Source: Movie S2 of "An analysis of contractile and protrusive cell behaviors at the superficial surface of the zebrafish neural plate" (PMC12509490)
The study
The authors use live confocal imaging of zebrafish embryos to study how cells at the superficial surface of the neural plate behave in the prospective hindbrain, while the plate converges on the midline and internalizes to form the neural keel. Cdh2 (N-cadherin) is a cell-cell adhesion protein needed for this process.

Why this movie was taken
It is part of the basic description of Cdh2 and of cell outlines at the plate surface. The embryo carries a Cdh2-GFP transgene, with no other treatment stated; the grey signal reports Cdh2. Single panel, dorsal view, anterior at the top. The yellow arrowhead marks the position of the midline. Stage given as 11 to 11.5 hours post-fertilization, about 28.5°C. Frames are every 6 s; 121 frames at that interval would cover about 12 min, less than the stage range given. No clock is printed. Scale bar 20 µm.

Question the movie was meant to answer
How is Cdh2 distributed at the superficial surface of neural plate cells, and how do its distribution and the cell outlines behave over time?

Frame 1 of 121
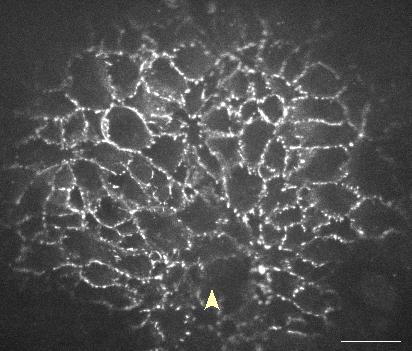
The zebrafish hindbrain neural plate is a sheet of neural progenitors that moves toward the midline and then sinks inward to form a solid keel. Cells must therefore pull on one another and shrink or exchange their surface contacts without coming apart. Cdh2 allows this: its extracellular domains bind Cdh2 on the neighbouring cell, while catenins link its tail to actomyosin. The movie asks how this adhesion protein is arranged at the superficial surface, and whether its clusters and the cell outlines hold steady or fluctuate over seconds to minutes.

At the start, cells are already joined by Cdh2, which is concentrated at their borders in strings of discrete puncta rather than even belts, with only faint signal across most cell surfaces. Exposed surfaces vary widely in size. Several cells on one flank are stretched toward the midline, whereas many near it have small or narrow profiles, as expected if surfaces shrink before internalization, though one frame cannot show shrinkage. Anteriorly, cell borders converge on a small midline focus. One large, rounded cell beside it has an unusually continuous Cdh2 outline and may be preparing to divide. The dim posterior midline and plate edges may lie outside the focal plane, so weak signal there need not mean less Cdh2.

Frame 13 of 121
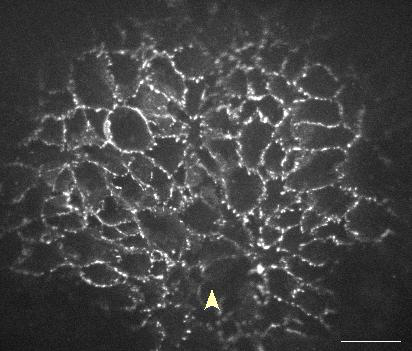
Over about 72 s, neural plate cells adjust the shape and length of their contacts while most keep the same neighbours. Two small cells lateral to the anterior midline, wedged against a larger one, show this best. The rounder of the two flattens and broadens toward its partner as its Cdh2-rich border with the larger cell shortens and kinks, and Cdh2 gathers into a brighter, straighter line along the pair's anterior edge. Local actomyosin tension probably shortens the membrane and crowds existing Cdh2 clusters together; new Cdh2 delivery would be slow to act in a minute. No completed neighbour exchange is visible.

The converging midline focus persists. Posteriorly, borders also radiate around a bright Cdh2 spot, but this lies about 16 µm to one side of the midline, so borders can gather away from the midline too. A small lateral cell also looks narrower, perhaps constricting. The large rounded cell keeps its shape and does not divide, so mitosis remains unproven. Outlines appearing at one lateral edge and fading anteriorly probably reflect a slight shift in focus.

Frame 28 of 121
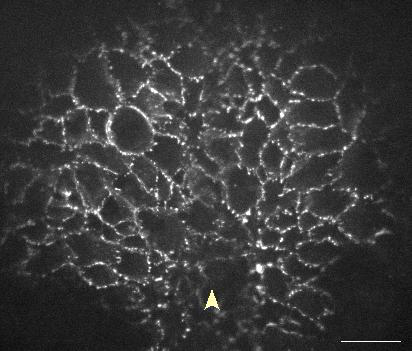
Over these 90 s, some neural plate cells shrink their superficial surfaces while Cdh2 keeps their borders joined. The larger cell beneath the wedged pair narrows gradually across the mediolateral axis, losing about 15% of its width and 12% of its area but little length. Its kinked border with the rounder partner straightens, and that partner becomes narrower and more oblique, so its earlier broadening was not a one-way change. The gradual narrowing fits anisotropic actomyosin contraction, although pulling by neighbours or a sloping, sinking surface could also contribute. Medial cells of this plate are known to constrict more mediolaterally than anteroposteriorly (PMC6372647). Cdh2 remains punctate, suggesting that contacts can remodel without becoming continuous belts.

Lateral cells on the same flank shift about 1 µm toward the midline. On the opposite flank, a small lateral profile becomes hard to resolve beside a bright Cdh2 spot, perhaps nearing surface closure. The anterior midline focus now surrounds a small dark profile, either a small cell surface or a change in focal depth. The large rounded cell becomes more circular, strengthening the case for mitotic rounding, but it has not divided.

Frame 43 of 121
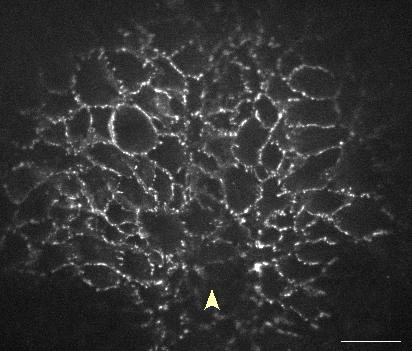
Surface constriction turns out to be reversible in some neural plate cells. The larger cell beneath the wedged pair stops narrowing and widens by about 20% over these 90 s, while its rounder partner stays small and oblique. The earlier narrowing was therefore not a steady step toward closure. This fits a pulse of actomyosin contraction followed by relaxation, or a changing pull from neighbours; without a myosin marker the two cannot be separated. Just posterior to it, a tiny Cdh2-ringed surface also opens wider. On the opposite flank, a dark cell beside the rounded cell hardly changes, so neighbourhoods are not contracting in step. Cdh2 stays punctate along borders as they change length, keeping cells attached.

Lateral cells on that flank now also move about 1 µm or more toward the midline, so both halves of the plate are converging. The large rounded cell is very slightly longer than wide, and its lateral Cdh2 border is no broader than before. It has not lost its rounded form, so mitosis remains possible, but it still has not divided. The bright lateral Cdh2 spot dims, leaving the suspected surface closure there unconfirmed.

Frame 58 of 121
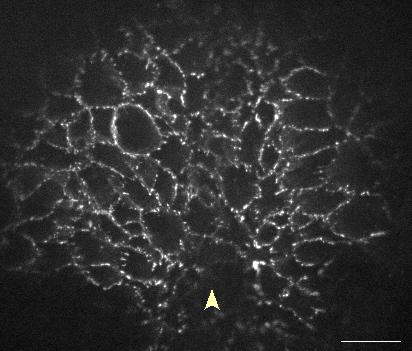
The two halves of the neural plate continue to converge: over these 90 s cells on both flanks move roughly 1 to 2 µm toward the midline. Their opposite directions rule out simple drift of the embryo. In step with this, the larger cell beneath the wedged pair narrows again, losing roughly 10 to 20% of its mediolateral width while keeping most of its length. Its re-expansion was therefore a pause between two narrowing phases, in keeping with pulsed actomyosin contraction, although squeezing by the converging sheet could add to it.

Just posterior to that cell, a tiny surface ringed by Cdh2 flattens within the first minute and is then no longer resolved, leaving only bright puncta. This is the best candidate so far for surface closure, probably as the cell internalizes, though sinking below the focal plane would look similar. Cdh2 puncta still line the surrounding borders, so the neighbours stay attached.

The dark cell beside the large rounded one keeps its area, and the rounded cell has still not divided.

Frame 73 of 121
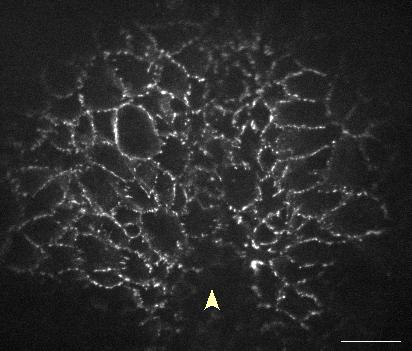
Small surfaces beside the midline keep constricting, and each along its own axis rather than only mediolaterally. On the flank opposite the large rounded cell, a narrow oval surface gradually loses about 10 to 15% of its area, mainly by shortening anteroposteriorly, and ends smaller and rounder. The elongated cell medial to it also shortens, while Cdh2 concentrates into two bright foci at its anterior tip. Contracting membrane probably crowds existing clusters there, though clustering could also reinforce a loaded junction. On the rounded cell's own flank, farther posteriorly, a small surface flattens as the one anterior to it becomes rounder, so shape changes in joined neighbours can be reciprocal.

Lateral cells move about another 0.5 to 1 µm inward, so local remodelling accompanies continuing convergence. Borders fade at the posterior midline, either because cells are sinking or because focus has shifted slightly.

The large rounded cell keeps its area but stretches slightly, and its long axis turns to lie within about 20° of the anteroposterior axis. A rounded cell that elongates without shrinking could be entering anaphase, but the chromosomes are not labelled and no furrow is visible yet.

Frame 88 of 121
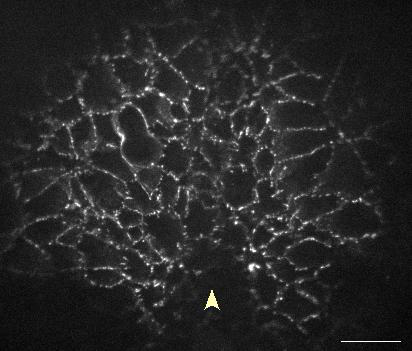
The large rounded cell is now dividing. Both long sides begin to dent within about 40 s, and the lateral border sinks deeper than the medial one (about 2.4 against 1.5 µm by the end), while the waist narrows by roughly a third, from 12 to 8 µm. This is a cytokinetic furrow, presumably drawn in by an actomyosin ring. The two lobes lie roughly anterior and posterior, so the daughters should align with the plate's long axis, although they have not yet separated. The preceding elongation was probably a late mitotic stage.

Cdh2 stays continuous around much of the dividing cell and is brightest at the deeper, lateral side of the furrow. Membrane crowding or apposed, folded membranes could explain this without new Cdh2, and adhesion to neighbours may make ingression uneven.

On the opposite flank, the elongated cell beneath the wedged pair keeps constricting, its anteroposterior length falling to about 10 µm, while the oval surface beside it re-expands, another reversal. Posterior to the dividing cell, a small Cdh2-ringed surface shrinks and becomes angular.

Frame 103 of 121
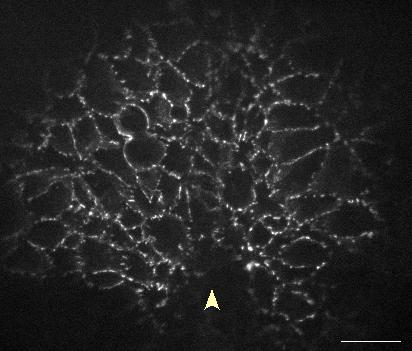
Cytokinesis advances in the dividing cell: over these 90 s the waist narrows by roughly another third, to about 5 µm, and both lobes become rounder, as expected if an actomyosin ring is still tightening. The medial notch now deepens until it nearly matches the lateral one (about 3 µm each), so the early lateral lead is lost. The two sides still look different: a bright Cdh2-lined fold cuts in laterally, while the medial edge is only faintly lined. No gap opens at the furrow. In Xenopus embryonic epithelium the closing ring deforms the cell-cell junctions (PMC5361196), so a neighbour's membrane is probably drawn in here too, though the two membranes cannot be resolved. No Cdh2 line crosses the waist, so the daughters have not built a new contact at this level.

On the opposite flank, the elongated cell beneath the wedged pair constricts to a small surface about 8 to 9 µm long, and the Cdh2 foci at its anterior tip become a row of short parallel bars, as if gathered membrane were folding. The oval beside it shrinks again. Lateral cells on both flanks still edge inward by about 1 µm.

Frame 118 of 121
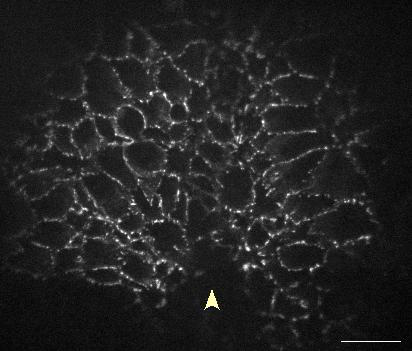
Cytokinesis nears completion at this level. The dividing cell's waist narrows further, to roughly 3 µm, as the bright lateral fold turns more mediolateral and reaches deeper between the lobes. A medial neighbour fills more of the notch opposite, and the two notches are now equally deep, about 4 µm each. The posterior daughter flattens into an oval and shows a larger profile than the anterior one (about 130 against 87 µm²), which could be a real difference or a tilted division. Only faint Cdh2 follows the posterior daughter's anterior edge, so a new daughter-daughter contact, if starting, is not yet Cdh2-rich. Neighbouring membranes wedged into the furrow may delay that contact while preserving adhesion.

On the opposite flank, the elongated cell beneath the wedged pair is now a remnant about 7 µm long, and the parallel Cdh2 bars at its tip bunch together. This is probably constriction toward internalization. Fine parallel Cdh2 lines also persist at the medial end of an elongated lateral cell. Such lines probably mark membrane folds or interdigitating protrusions, but a sloping membrane could look similar. Posterior to the daughters, the small Cdh2-ringed surface collapses almost to a slit, another likely closure.

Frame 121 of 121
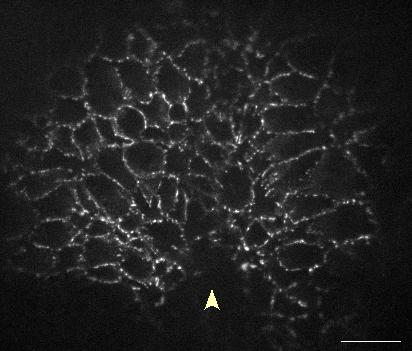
Over these last 18 s, the neural plate changes little. The Cdh2-lined lateral fold stays wedged between the two daughter lobes, with no clear further narrowing of the waist and no continuous Cdh2-rich contact between them. Late furrowing is probably slow on this timescale, and abscission cannot be judged from this plane. The fine parallel Cdh2 lines at the medial end of the elongated lateral cell persist, as do the bunched bars at the tip of the nearly closed cell beneath the wedged pair. Those bars have lasted about three minutes, so they are not brief protrusions; membrane folds or interdigitations fit, although sloping membrane remains possible. Posterior to the daughters and well lateral to the midline, the small Cdh2-ringed surface is reduced to a slit edged by puncta, either a closing surface or one leaving focus.

Across the whole movie, Cdh2 remains mostly punctate along borders while surfaces shrink, re-expand and divide without visible gaps. Adhesion is thus retained through fluctuating contacts, but the movie alone does not show that Cdh2 drives these shape changes.

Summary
Neural plate cells converge on the midline as a joined sheet, presumably pulled by actomyosin, while Cdh2 holds neighbours together. From the start, Cdh2 forms strings of puncta along most borders. Over about 12 min, lateral cells move toward the midline by roughly 3 to 8 µm on the flank with the dividing cell and 6 to 11 µm on the other. Surfaces shrink unevenly and often with reversals: one cell near the midline narrows by about 15% by 2.7 min, widens by 4.2 min, narrows again by 5.7 min and then collapses from about 13 µm to 7 µm long by the end. This fits constriction in pulses, although pulling by neighbours could contribute; in this tissue, medial surface constriction needs myosin-II (PMC6372647). Around 5 to 6 min a tiny Cdh2-ringed surface disappears, and another narrows to a slit by 12 min, probably by closing, though sinking below focus would look similar.

A large rounded cell elongates by 7.2 min and is visibly furrowing by about 8 min. Its waist falls from 12 to 8 µm by 8.7 min, about 5 µm by 10.2 min and 3 µm by 12 min, when a Cdh2-lined fold lies between the lobes. No gap opens in the sheet at this level, so convergence, surface remodelling and division proceed with adhesion apparently intact.

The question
The movie answers this partly. Distribution is clear: Cdh2 is mostly punctate along borders and sparse across surfaces, with brighter foci at some vertices and a smoother outline around the dividing cell (frames 1, 28 and 121). Outlines clearly fluctuate, as borders bend, shorten and lengthen (frames 1 to 58), and some fluctuating surfaces end up nearly closed (frames 73 to 121). Puncta sometimes crowd as borders shorten (frames 13 and 73), but individual clusters were not tracked here; a companion movie from the study does follow two puncta merging. Focal shifts and strong overall dimming, probably bleaching, prevent reliable comparison of Cdh2 amounts. Surface loss through internalization is only suggested, and the movie does not test whether Cdh2 causes the shape changes.

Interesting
First, the furrow starts deeper on the lateral side, but the medial side catches up within about 1.5 min and both end equally deep. What stays unequal is Cdh2: a bright fold enters laterally, the medial side is faint, and no obvious Cdh2-rich daughter contact forms. The neighbour may be drawn inward, preserving adhesion. The early asymmetry is clear in this one cell; the neighbour's role is moderately likely. Mosaic membrane labelling with z-stacks, then Cdh2 loss, would test it.

Second, Cdh2 is smoother around this cell before division than on most neighbours. Rounding may spread clusters or press membranes together, or a steep wall may simply look continuous. I am confident of the pattern in this one cell, but not the cause. Many mitoses with chromatin and uniform membrane markers would help.

Third, short parallel Cdh2 lines occur at the ends of several cells. One set, on the dividing cell's flank, is present from the start and lasts most of the movie; another grows from two foci at the tip of the collapsing cell (frames 73 to 121). They could be folds or interdigitations storing membrane as surfaces shrink, though the early set shows that a collapsing surface is not required. Confidence is low because sloping membranes could look alike; super-resolution z-stacks or electron microscopy could distinguish them.

